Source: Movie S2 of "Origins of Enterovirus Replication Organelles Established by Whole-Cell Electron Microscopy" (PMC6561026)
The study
Enteroviruses copy their genomes at virus-induced membrane structures called replication organelles. The authors combine live-cell fluorescence imaging with electron microscopy of whole cells infected with coxsackievirus B3 (CVB3) to ask which cellular membranes these structures come from.

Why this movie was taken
It is the live-cell view of infection, used to follow a viral protein alongside the Golgi apparatus. BGM(S1-10) cells, which express most of GFP (strands 1-10), were transduced with mCherry-GM130, a cis-Golgi marker (red), and infected with CVB3 3A(S11), whose 3A protein carries the missing GFP strand. Green therefore reports viral 3A protein made in the cell. Single panel, confocal microscopy, 63x objective, live at 37°C. One frame every 5 min; the printed clock (hours:minutes, taken as time after infection) runs from 03:30 to 07:35. Scale bar 10 µm. Any arrowheads were added by the authors to point at examples of signal.

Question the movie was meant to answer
Where and when does viral 3A signal appear in an infected cell, how does it change over time, and what happens to the Golgi marker meanwhile?

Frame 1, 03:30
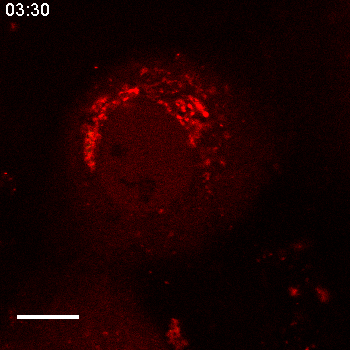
The cell is still running a largely intact Golgi apparatus, although by the clock it is three and a half hours into infection. Normally, cis-Golgi cisternae receive cargo from the ER, and GM130 on their cytoplasmic face helps tether incoming vesicles and link stacks into a ribbon. Here mCherry-GM130 marks clustered, tubular-looking elements that hug roughly half the nuclear rim, with small outlying puncta that may be peripheral Golgi elements or transport intermediates. A dim, diffuse pool outlines the nucleus, where the darker patches are probably nucleoli.

CVB3 delivers a positive-strand RNA that ribosomes translate into a polyprotein, which viral proteases cut into parts including 3A. From other work, membrane-anchored 3A binds GBF1 and helps recruit PI4KB, making PI4P-rich membranes that support RNA replication. In this cell, 3A carrying strand 11 should complete GFP(1-10) and fluoresce, with a lag for assembly and chromophore maturation.

3A is essentially undetectable now. The close-up shows only a trace of possible GFP within one Golgi arm, too close to noise to call. Viral translation may therefore already be under way below detection. The experiment asks whether 3A first appears on this Golgi, and whether the ribbon survives its accumulation.

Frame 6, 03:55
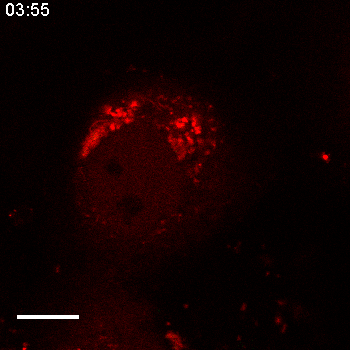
The infected cell is still without detectable 3A, while its Golgi keeps remodelling on a scale of minutes. GM130-positive elements gather into two denser clusters on either side of the nucleus. Between them, thin tubules appear and change shape from one time point to the next, most clearly at 03:35 and again faintly by 03:55. Such strands are probably membrane links or transport tubules, moved along microtubules by motors, so the cis-Golgi is still dynamic. Within the cluster further from the flattened arm, elements look chunkier and more separate by 03:55.

This could be the start of ribbon unlinking, but ordinary Golgi turnover or a changed optical section would look similar; the altered nucleolar outlines suggest the plane has shifted. GM130 remains concentrated beside the nucleus, so there is no clear dispersal.

The lack of signal does not mean translation is absent: 3A may be too scarce, or the reconstituted GFP not yet mature. The first 3A in the field comes instead from an adjoining cell, where a single small focus sits at 03:45 and 03:50 outside that cell's GM130 clump. It shows that the reporter already works here and hints that the cells are not in step. Nothing yet links the Golgi's changes to 3A.

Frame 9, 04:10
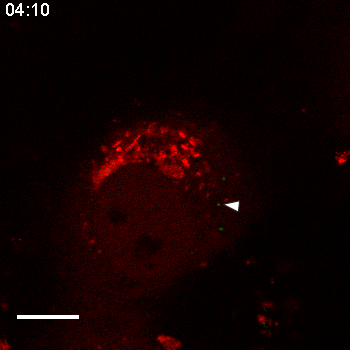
The infected cell now shows its first clear 3A foci, and they lie outside the main Golgi. Small puncta appear in the cytoplasm at 04:05, and by 04:10 three line the side of the nucleus beyond the GM130 cluster. They sit near a few outlying GM130 puncta without clearly overlapping them. Enough 3A has presumably been translated, membrane-inserted and joined to GFP(1-10) to be seen; appearing as spots suggests 3A concentrates at discrete membrane sites. In the study's correlative EM, the first foci matched replication organelles connected to the ER, which fits this placement, though the movie has no ER marker. Whether any spot persists or moves cannot be followed at five-minute spacing.

The Golgi remains juxtanuclear and keeps reshaping: chunky elements and a short tubule now fill the gap between the two clusters. That argues against the steady unlinking I raised earlier, so 3A foci precede any obvious Golgi dispersal. The trace in the Golgi arm has not clearly grown.

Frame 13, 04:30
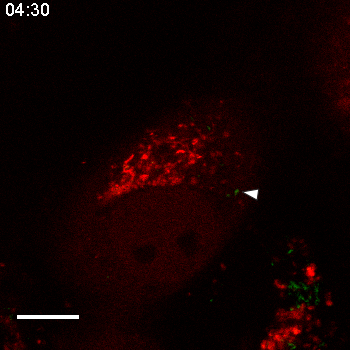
The infected cell is still in the early, focal stage of 3A accumulation: new sites appear, but each holds little protein. Foci that first lined one side of the nucleus now also lie in the cytoplasm beyond the Golgi, and most avoid GM130. A focus by the nuclear edge is seen at every time point, and by 04:30 it looks larger and irregular. If it is the same one, this membrane site persists and gathers 3A, or nearby sites cluster.

The Golgi stays juxtanuclear but becomes looser. Its dense arm thins and more small GM130 elements lie at its outer side. This could be early unlinking, perhaps as 3A disturbs GBF1–Arf1 traffic, but the nucleus and nucleoli also shift, so a changed optical section may contribute.

A neighbouring cell, coming into view, has a denser, branching 3A network between coarse GM130 clumps. It is probably further along, showing that substantial 3A can accumulate beside Golgi membranes with little overlap.

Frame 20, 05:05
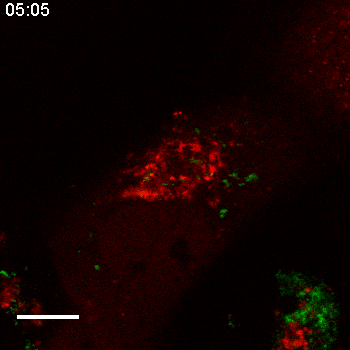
Viral 3A is now building up at two kinds of site: the cytoplasmic foci are enlarging, and a second population is emerging within the Golgi region. A spot touching a curved GM130 element at 04:35 is the first clear Golgi-associated signal, about half an hour after the cytoplasmic foci. By 05:05 several 3A patches sit between GM130 elements, some apparently overlapping. In the study's EM, ER-connected replication organelles came first, followed by ones from the trans-Golgi network. That fits this order, although a cis-Golgi marker cannot identify the donor membrane here.

Outside the Golgi, foci become irregular clusters by 04:50, probably through continued 3A synthesis and membrane remodelling, with clustering of neighbours possible. The Golgi keeps rearranging but remains juxtanuclear, so the loosening at 04:30 was not the start of steady dispersal.

In the neighbouring cell, 3A expands into a dense meshwork while GM130 occupies less of the visible section, suggesting that Golgi disruption accompanies later accumulation.

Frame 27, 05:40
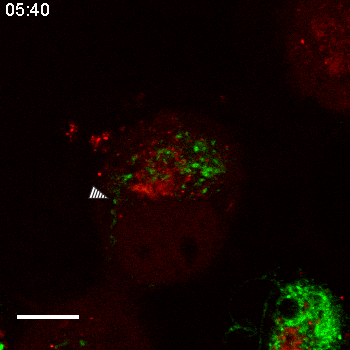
The infected cell now enters rapid 3A accumulation, and its Golgi begins to lose its organization. Inside and beside the Golgi region, small 3A patches multiply into a dense field by 05:40, mostly interleaved with GM130 rather than on it. Continued viral translation and new replication membranes probably drive this, although outlying foci also draw closer as the cell contracts. From 05:20 to 05:40, bright, tubular GM130 elements give way to a finer, hazier mass and Golgi signal drops by about a third while the diffuse nuclear pool holds steady, so bleaching is unlikely; clumps are left at the cell's edge. This fits 3A-disturbed GBF1–Arf1 traffic, but focus may contribute.

Beside the nucleus, the marked 3A spot enlarges from 05:10. By 05:15 it lies in line with a second focus; both lengthen and nearly meet, making a strand about 9 µm long by 05:30. Neighbouring sites therefore align, perhaps along one ER element. The brighter end also shifts about 6 µm along the nuclear side toward the Golgi by 05:35, so transport probably accounts for much of the strand's loss from this place by 05:40, when only faint puncta remain there.

The cell body rounds up, probably early cytopathic effect. The neighbour's 3A grows stronger still around a round dark space, probably a vacuole. From about 05:25 a thin, curved 3A-bearing outline also swells from its side, like the edge of a bleb.

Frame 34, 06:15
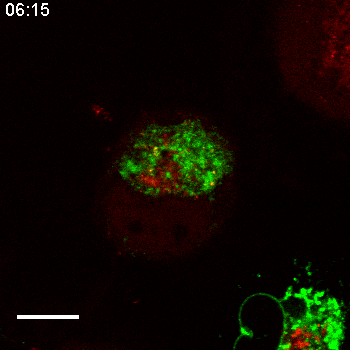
The infected cell now passes from separate 3A foci to a nearly continuous mass of 3A-bearing membrane in the Golgi region. Patches multiply and join between 05:50 and 06:05, and 3A signal in the section rises about fourfold from 05:40 to 06:15, as expected if new genomes feed more translation and more replication membranes form; GFP maturation may add a lag. The marked 3A strand gathers at the Golgi's flank by 05:50, then becomes indistinguishable from the mass, which again favours movement toward the Golgi over dispersal. Few foci remain elsewhere, but from about 06:10 a faint, broken 3A line begins to trace the nuclear edge.

GM130 loses another third of its signal by 06:10, leaving a diffuse remnant against the nucleus, enclosed by 3A. In mock-infected cells the Golgi stayed intact throughout imaging [PMC4935779], so infection is the likely cause. A few spots overlap from about 06:05, but no more than crowding alone would give, so replication membranes probably do not simply coat cis-Golgi elements.

In the neighbour, 3A coarsens into clumps between 06:05 and 06:10, and the curved outline becomes a sharp, continuous arc around a dark space, perhaps a bleb or swollen vacuole. The pattern then barely changes by 06:15; lysis or death would explain so abrupt a switch. A third cell shows its first 3A focus at 06:00, near its edge.

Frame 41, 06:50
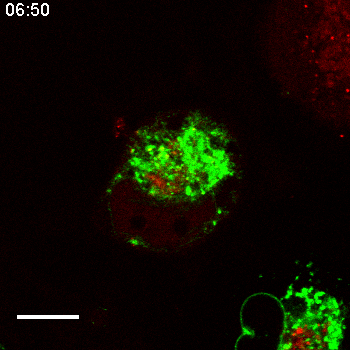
The infected cell keeps loading 3A into its juxtanuclear membrane mass, and 3A now also spreads around the nucleus. Total 3A signal in the section about doubles between 06:15 and 06:50, rising steadily rather than in a burst. The mass's outline expands only modestly while its fine patches become coarse clumps, so existing replication membranes are probably gaining 3A and packing together, though delayed GFP maturation may contribute.

The faint, broken line at the nuclear edge fills in: patches beside the nucleus at 06:25 grow distinct by 06:40, and by 06:50 the line follows most of the free nuclear edge. From about 06:35 a second thin line with haze crosses the nucleus just below the mass. Together these fit 3A in the nuclear envelope, perhaps folded under the mass, or in adjoining ER, which are continuous. Perinuclear cytoplasm squeezed thin by rounding could mimic the rim, but less easily the inner line. Dark round spaces begin to open at the edge of the mass by 06:45, probably early vacuoles.

GM130 persists as a dim, hazy remnant increasingly broken up by 3A. Overlap increases, but only as much as crowding would produce.

The neighbour's 3A pattern and smooth arc hardly change, arguing against an actively cycling bleb and suggesting that its membrane remodelling has largely stalled, perhaps because the cell is dying.

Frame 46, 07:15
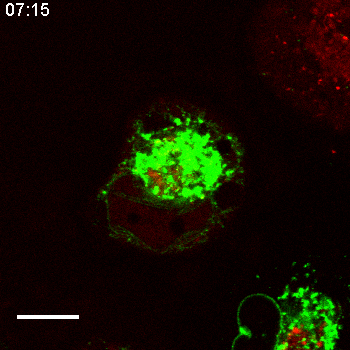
The infected cell now spreads 3A through a continuous membrane network as well as its packed juxtanuclear mass. By 07:05 the thin 3A line outlines the whole free edge of the nucleus, and the line crossing the nucleus below the mass sharpens, with nuclear haze on both sides. By 07:15, fine parallel strands lie against the far nuclear side, which has become indented. An infolded nuclear envelope and adjoining ER would explain this pattern better than the squeezed cytoplasm I allowed earlier. The bright spot there fades after 07:00 as the strands become clear; its 3A may have spread along them or left the section.

The mass becomes nearly solid as gaps fill, though saturated signal hides internal detail. Around it, strands and clumps border enlarging dark round spaces, probably vacuoles of advancing cytopathic effect. GM130 survives only as a small hazy pocket near the nucleus, so Golgi disruption is severe but not total.

The neighbour barely changes, still consistent with stalled remodelling.

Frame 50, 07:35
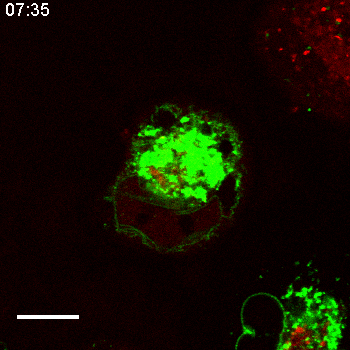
The infected cell is approaching a late plateau: its juxtanuclear 3A mass hardly changes while vacuoles take shape around it, although about a third of the mass is saturated and could hide further gain. The nuclear rim, which is not saturated, still brightens by about half, so 3A continues to collect in or redistribute to these membranes. The dark space beside the nucleus, open at 07:15, gains a 3A-bearing border by 07:20 and narrows by 07:35. Other vacuoles are also partly rimmed, probably by displaced ER or replication membranes, though 3A could lie in the vacuole membrane itself. The strands against the far nuclear side tighten into smooth paired lines, strengthening the case for nuclear envelope with adjoining ER. A hazy 3A bulge pushes into the nuclear fold from 07:20 to 07:30 and is gone by 07:35, so this region still moves or shifts through the section. The GM130 pocket persists, mostly separate from 3A.

The neighbour remains static. The third cell, with scattered GM130 puncta, now holds about nine small 3A foci, up from about four at 07:15, several beside GM130 without clear overlap. It is probably beginning the same sequence later: infection is asynchronous, and 3A again starts as discrete foci.

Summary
CVB3 RNA is translated into a polyprotein, and proteases release 3A, which anchors in membranes. From other work, it recruits GBF1 and helps recruit PI4KB, producing PI4P-rich membranes for RNA replication while disturbing Golgi traffic. Here, strand 11 on 3A completes GFP, so signal follows translation with a delay.

At 03:30 the main cell has a juxtanuclear Golgi and no clear 3A. The first foci appear outside it at 04:05–04:10, while the Golgi keeps remodelling. 3A first touches the Golgi region at 04:35 and occupies several patches there by 05:05. From 05:10 to 05:40 these multiply, GM130 becomes fine and hazy, and the cell rounds; a 3A strand beside the nucleus shifts toward the Golgi and joins it by 05:50. Patches merge by 06:15. Total 3A rises about fourfold from 05:40 to 06:15 and doubles again by 06:50, steadily, probably as new genomes feed further translation. 3A also lines the nuclear rim, faintly from about 06:10 and completely by 07:05, and vacuoles develop before growth slows toward 07:35. A small GM130 pocket survives. Neighbouring cells run earlier or later, so infection is asynchronous.

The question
The movie answers this partly. When and where 3A becomes detectable is clear in this cell: as discrete cytoplasmic foci outside the main Golgi (04:05–04:10), then within the Golgi region (04:35–05:05), expanding into a dense juxtanuclear mass (05:40–06:50) and a perinuclear network (06:10–07:35). The half-hour delay before Golgi signal matches earlier work with this reporter, typically 25 minutes [PMC4935779]. GM130 stays juxtanuclear during the first foci, loses its organization around 05:40, and shrinks to a remnant by 06:15, mostly interleaved with 3A. Between 05:20 and 06:10 its Golgi signal falls by more than half while the diffuse nuclear pool stays level, so bleaching does not explain the loss.

The donor membranes remain unproven: there is no ER or trans-Golgi marker, and crowded membranes are unresolved. Detection lag hides the true onset, focus shifts complicate GM130 loss, and timing with 3A cannot establish cause. Only one cell is followed throughout.

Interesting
1. 3A lines the nuclear edge and, from about 06:35, runs along a fold as the nucleus becomes concave beneath the mass. Excess 3A may spill into ER and nuclear envelope while packed membranes or contraction deform the nucleus. Moderately sure about the envelope, less about the force. Test: lamin and ER markers, z-stacks, correlative EM.

2. The advanced neighbour swells a thin 3A-bearing outline from about 05:25; between 06:05 and 06:10 its 3A coarsens and the outline becomes a sharp arc, and then the pattern is nearly unchanged to 07:35. The cell may have lysed or died at that step, leaving 3A on a bleb or vacuole membrane. Sure of the abrupt stasis, unsure of the cause. Test: a membrane-impermeant dye, photobleaching and a plasma membrane marker.

3. The third cell has scattered GM130 at 06:50 with only an occasional 3A focus since 06:00, before about nine foci are present by 07:35. Its Golgi might disperse at low 3A, perhaps through other viral proteins, unlike in the main cell. Low confidence: much of the cell lies outside the field, and its earlier Golgi is unknown. Test: whole-cell volumes with uninfected controls, and 3A mutants that cannot bind GBF1.

